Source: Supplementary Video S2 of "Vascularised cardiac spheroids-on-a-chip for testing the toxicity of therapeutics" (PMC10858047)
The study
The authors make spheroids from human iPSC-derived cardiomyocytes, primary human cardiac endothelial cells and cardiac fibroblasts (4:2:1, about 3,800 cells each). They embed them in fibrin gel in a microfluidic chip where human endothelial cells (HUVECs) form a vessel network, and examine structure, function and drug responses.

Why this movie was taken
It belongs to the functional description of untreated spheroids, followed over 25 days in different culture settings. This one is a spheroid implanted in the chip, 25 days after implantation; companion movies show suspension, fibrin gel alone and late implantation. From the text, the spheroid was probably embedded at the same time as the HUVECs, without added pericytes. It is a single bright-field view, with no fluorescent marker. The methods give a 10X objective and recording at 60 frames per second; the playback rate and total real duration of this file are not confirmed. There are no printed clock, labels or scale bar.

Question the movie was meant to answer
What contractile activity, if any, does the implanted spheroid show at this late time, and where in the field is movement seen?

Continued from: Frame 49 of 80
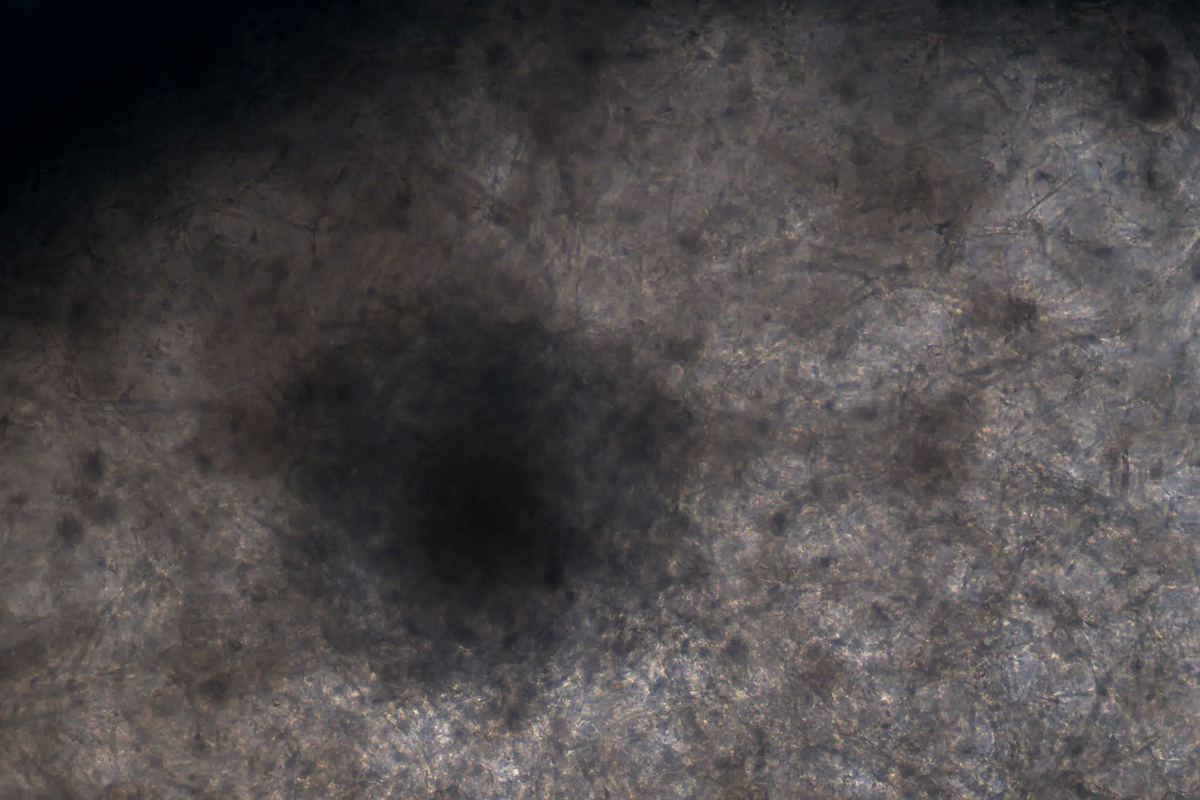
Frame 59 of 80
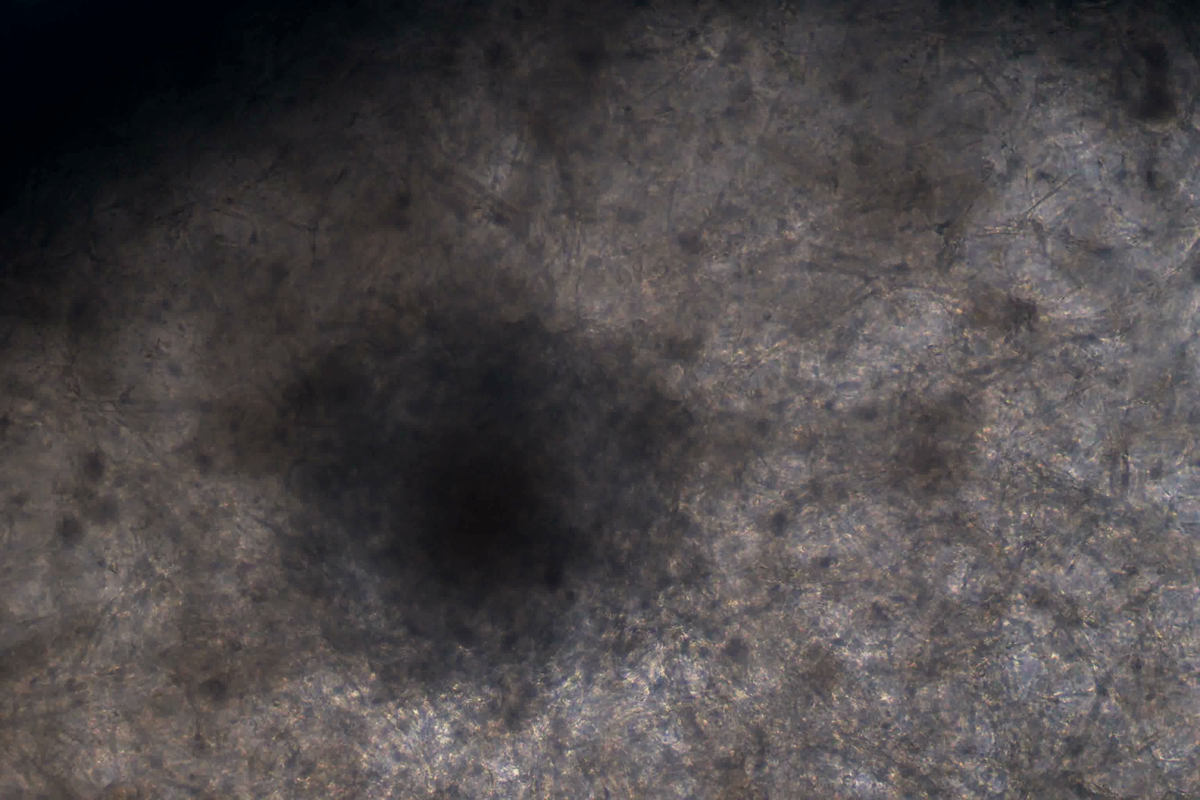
The spheroid beats twice in this stretch. Around frame 51 the tissue by the projection begins to move inward while the opposite margin stays at rest, and at frame 53 the opposite margin has joined; all are relaxed again at frames 54 to 56. At frame 57 most of the mobile margin is pulled in together, and by frames 58 and 59 it has recoiled.

The rhythm stays regular within the coarse sampling, at about four to five frames per beat, so one pacemaking source probably drives the tissue, with a consistent delay between the earlier and later sides. The gel on the far side of the spheroid's paler lobe shows no beat above the background, so the pull is not equal all around; myocytes may be concentrated near the core's active end, or the matrix may be stiffer on the quiet side.

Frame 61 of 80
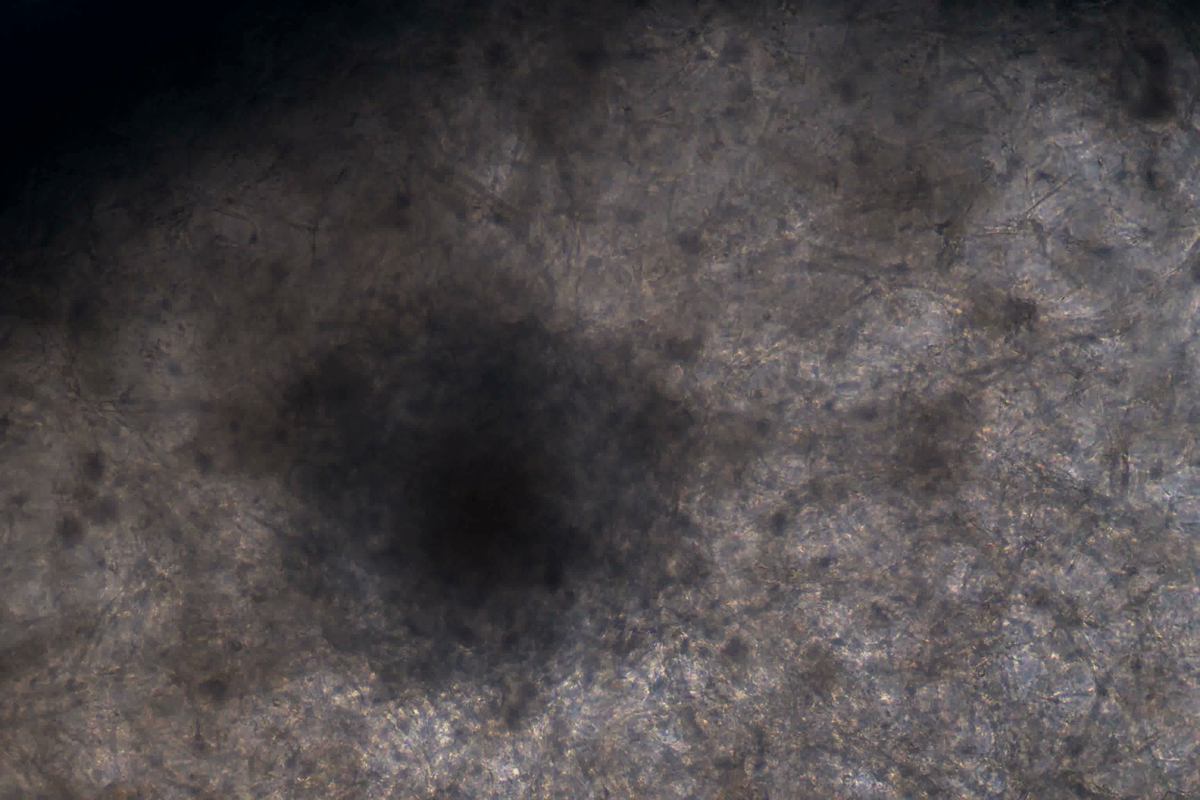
The spheroid contracts again. It is still relaxed at frame 60, which repeats the image of frame 59, and at frame 61 the tissue beside the projection moves inward by about 0.2% of the spheroid's width. The neighbouring flank follows by about half to two thirds of that, and the opposite margin by less, as expected for a frame caught before the later side reaches its full pull.

The softened core texture is compression, but the movement at the margins converges from several directions and matches the previous contractions, so it is a real twitch.

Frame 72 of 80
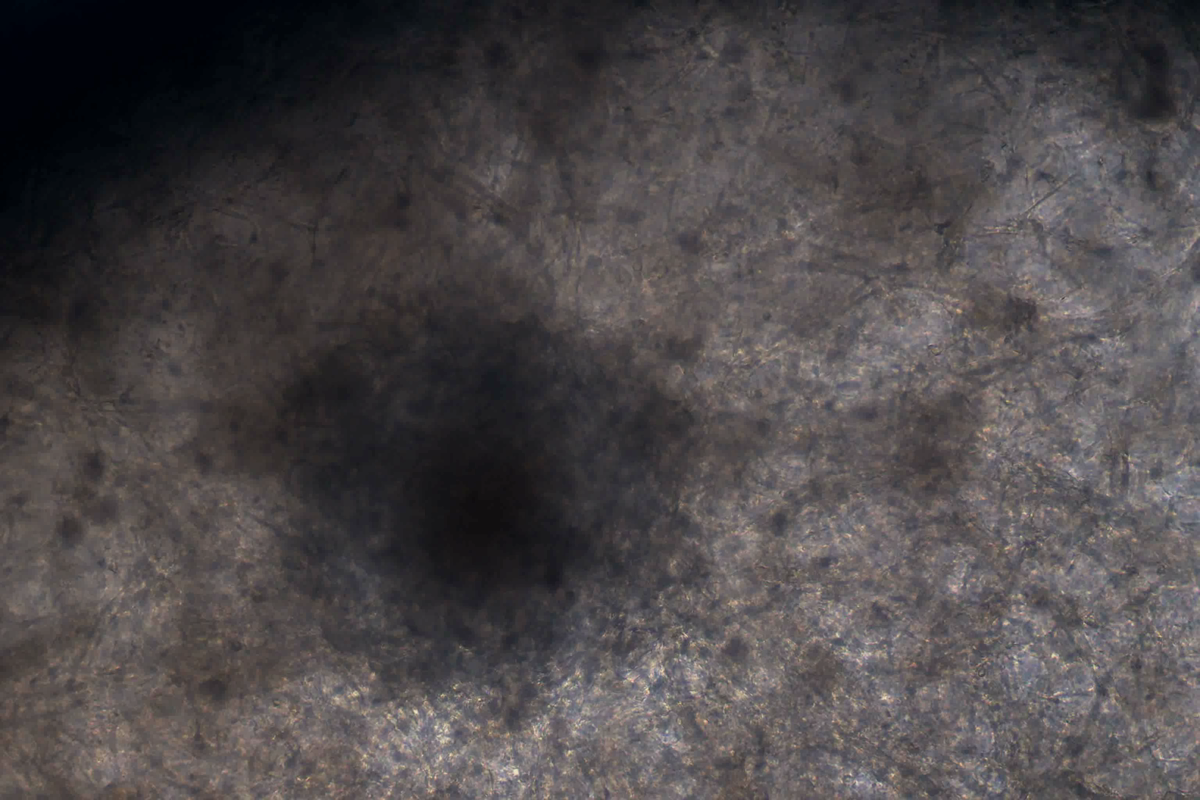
The spheroid relaxes from the previous twitch and beats twice more, around frames 65 to 67 and at 70 to 71, returning to its resting position by frame 72. At frame 65 only the projection side and, more weakly, the flank are pulled in; at frames 66 and 67 the opposite margin follows. At frames 70 and 71 both sides are drawn in at once, because the frame falls between the early and late phases.

The persistence of this order points to coordinated activation with a delay, rather than to independent patches beating at their own rates, which would slip out of step. Over 25 days non-myocytes and matrix may have come to lie between myocyte groups and slowed conduction, but bright field identifies neither the cells nor their junctions.

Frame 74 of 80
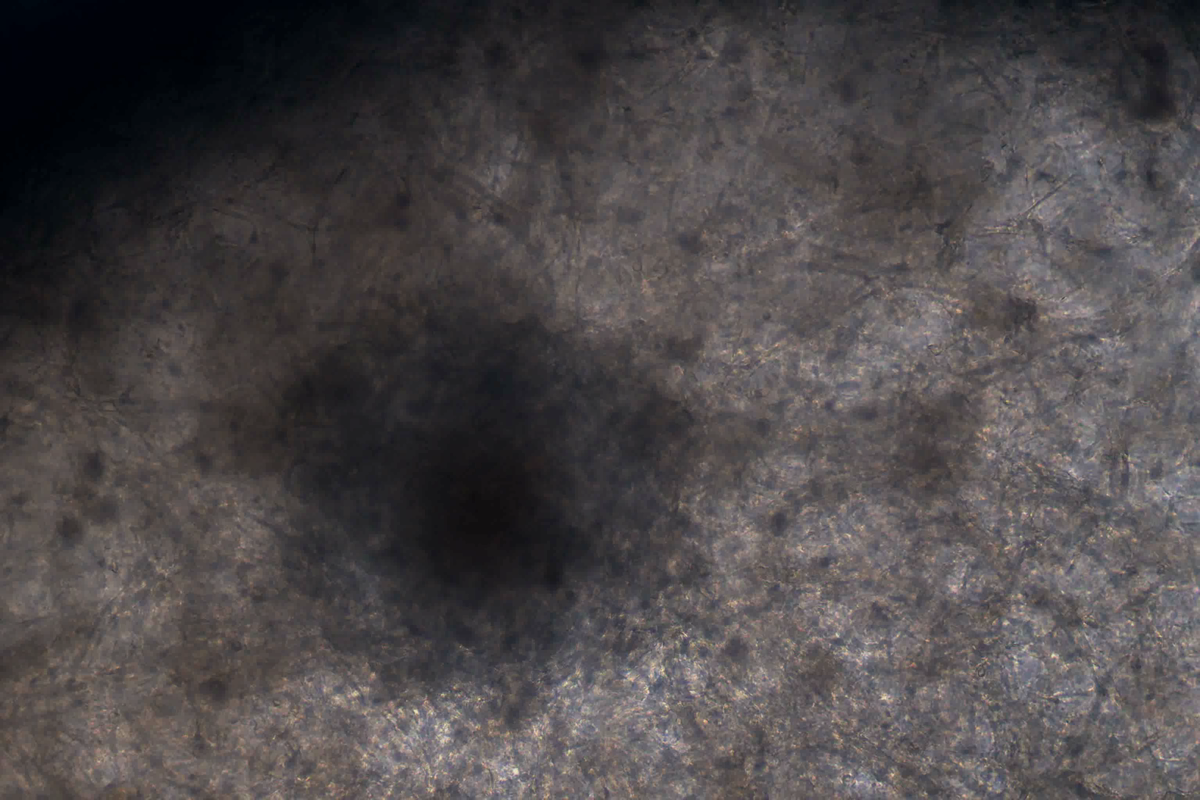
The spheroid goes from full diastole into another contraction. At frame 73 the tissue around it lies at one of its most relaxed positions; at frame 74 the tissue by the projection is pulled inward by about 0.2% of the spheroid's width, with the flank following strongly and the opposite margin less.

The whole upstroke falls within one frame step, so its speed cannot be measured. The pull is as large as in the earliest beats, which argues against a loss of force during the clip.

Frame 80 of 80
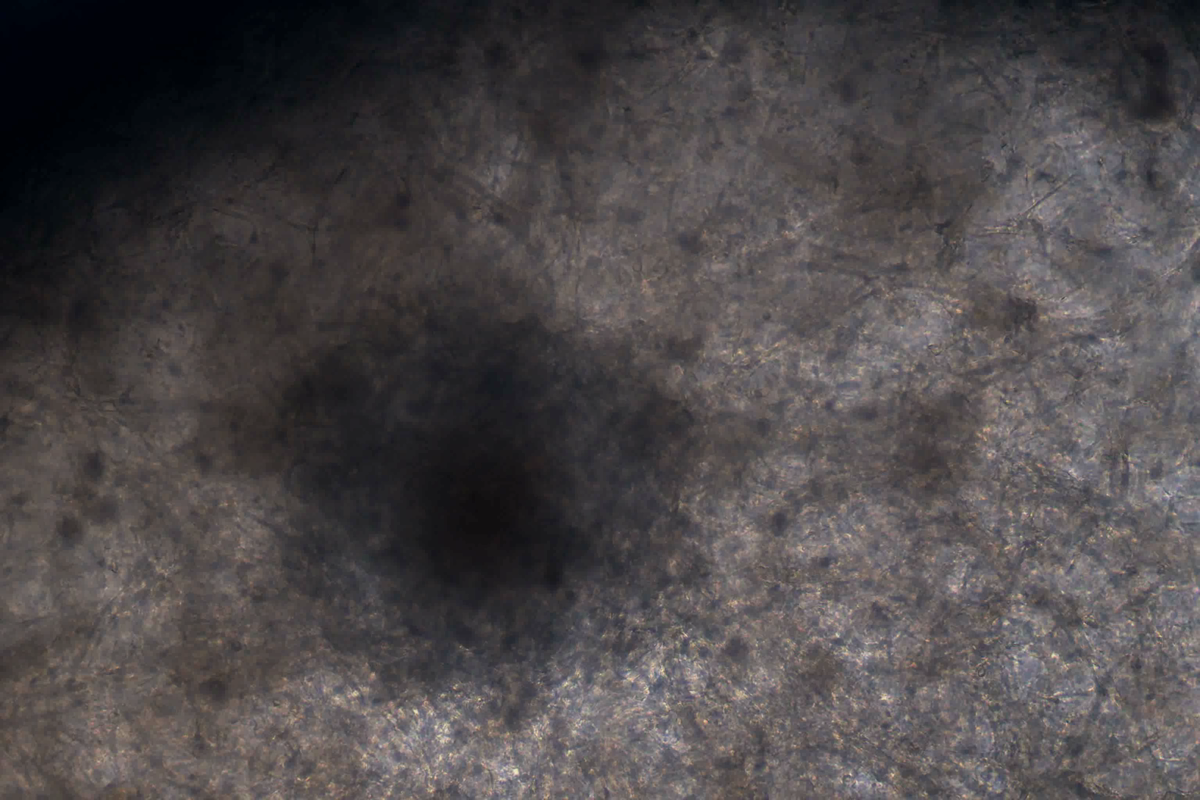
The spheroid is still beating when the movie ends. It stays contracted at frame 75, relaxes over frames 76 to 78, and starts its last beat at frame 79, when the projection side is pulled in and the opposite margin is still. At frame 80 the opposite margin is drawn in as well.

This makes about 18 contractions in 80 frames, one every 4.5 frames, with the same leading side wherever the order can be read. The answer for this clip is therefore small, regular beating, strongest in the tissue just outside the core's active end and passed into the attached gel. At 60 frames per second this would exceed 800 beats per minute, so the file runs faster than life and the real rate is unknown; if the tissue beat about once per second, as cardiomyocyte-fibroblast spheroids do near day 30 (PMC7033479), the clip would span some 18 seconds.

Calcium or voltage imaging with known timing would show whether the delay across the spheroid is slow conduction or weak coupling between two regions.

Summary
The spheroid combines iPSC-derived cardiomyocytes, which generate force, with fibroblasts and endothelial cells that support them, all anchored in a fibrin gel. In working cardiac tissue, calcium released during each action potential lets myosin pull on actin, gap junctions coordinate the myocytes, and the shortening spheroid tugs on attached matrix.

Here, 25 days after implantation, the spheroid still beats. About 18 small, regular contractions occur in 80 frames, roughly one every 4.5 frames, each followed by return to a resting position. At each beat the surrounding tissue converges on the end of the dense core beside the compact dark spot, by at most about 0.2% of the spheroid's width. The margin with the small projection moves first and the opposite margin later, by roughly a tenth of a beat cycle, and the order repeats from beat to beat. The relaxed position recurs and the pull does not fade, so the muscle is neither in contracture nor failing during the clip.

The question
The movie answers it: the implanted spheroid contracts rhythmically at this late time. Movement is largest in the tissue just outside the margin with the projection, on the adjacent flank and at the opposite margin, and it fades into the gel but is detectable out to about a spheroid width or more from the core. Frames 24 to 27 and 42 to 46 show contraction and recoil best; frames 16 to 17, 34 to 35, 64 to 66 and 78 to 80 show the delay between the two sides. The gel beyond the paler lobe shows no detectable beat, and shortening inside the opaque core cannot be followed. The real rate is unknown: 60 frames per second would imply over 800 beats per minute, so the recording rate is not preserved. Force is not measured either.

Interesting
The opposite margin contracts after the projection side. Distant gel on the flank moves almost in step with the nearby tissue, so slow transmission through the gel is an unlikely cause; delayed activation within the muscle is more probable. Confidence in the delay is moderate to high, and in its cause low. Voltage or calcium imaging with connexin-43 and troponin staining would test whether non-myocytes slow conduction or separate two myocyte groups.

Tissue displacement is several times smaller than in the companion clips of spheroids in suspension, in gel alone or after late implantation, if magnification is the same. A stiff, cell-filled gel could restrain the muscle, or fewer myocytes may be working; confidence is low, with one spheroid per clip. Stiffness measurements, and beating before and after softening the fibrin, would help.

The pull is uneven around the spheroid and centres near the edge of its darkest zone. That zone could be thicker, myocyte-rich tissue, or compacted or dying cells beside an active rim; opacity cannot tell these apart. Optical sections after clearing, with troponin, hypoxia and cell-death staining, would decide.

The margin grades into a gel full of elongated processes, with no open vessel identifiable. Cells may have left the spheroid or gel cells grown against it; that they move together with each beat shows attachment, not origin. Differently labelled spheroid cells and HUVECs, with CD31 staining and dextran perfusion, would show who they are and whether vessels are present.

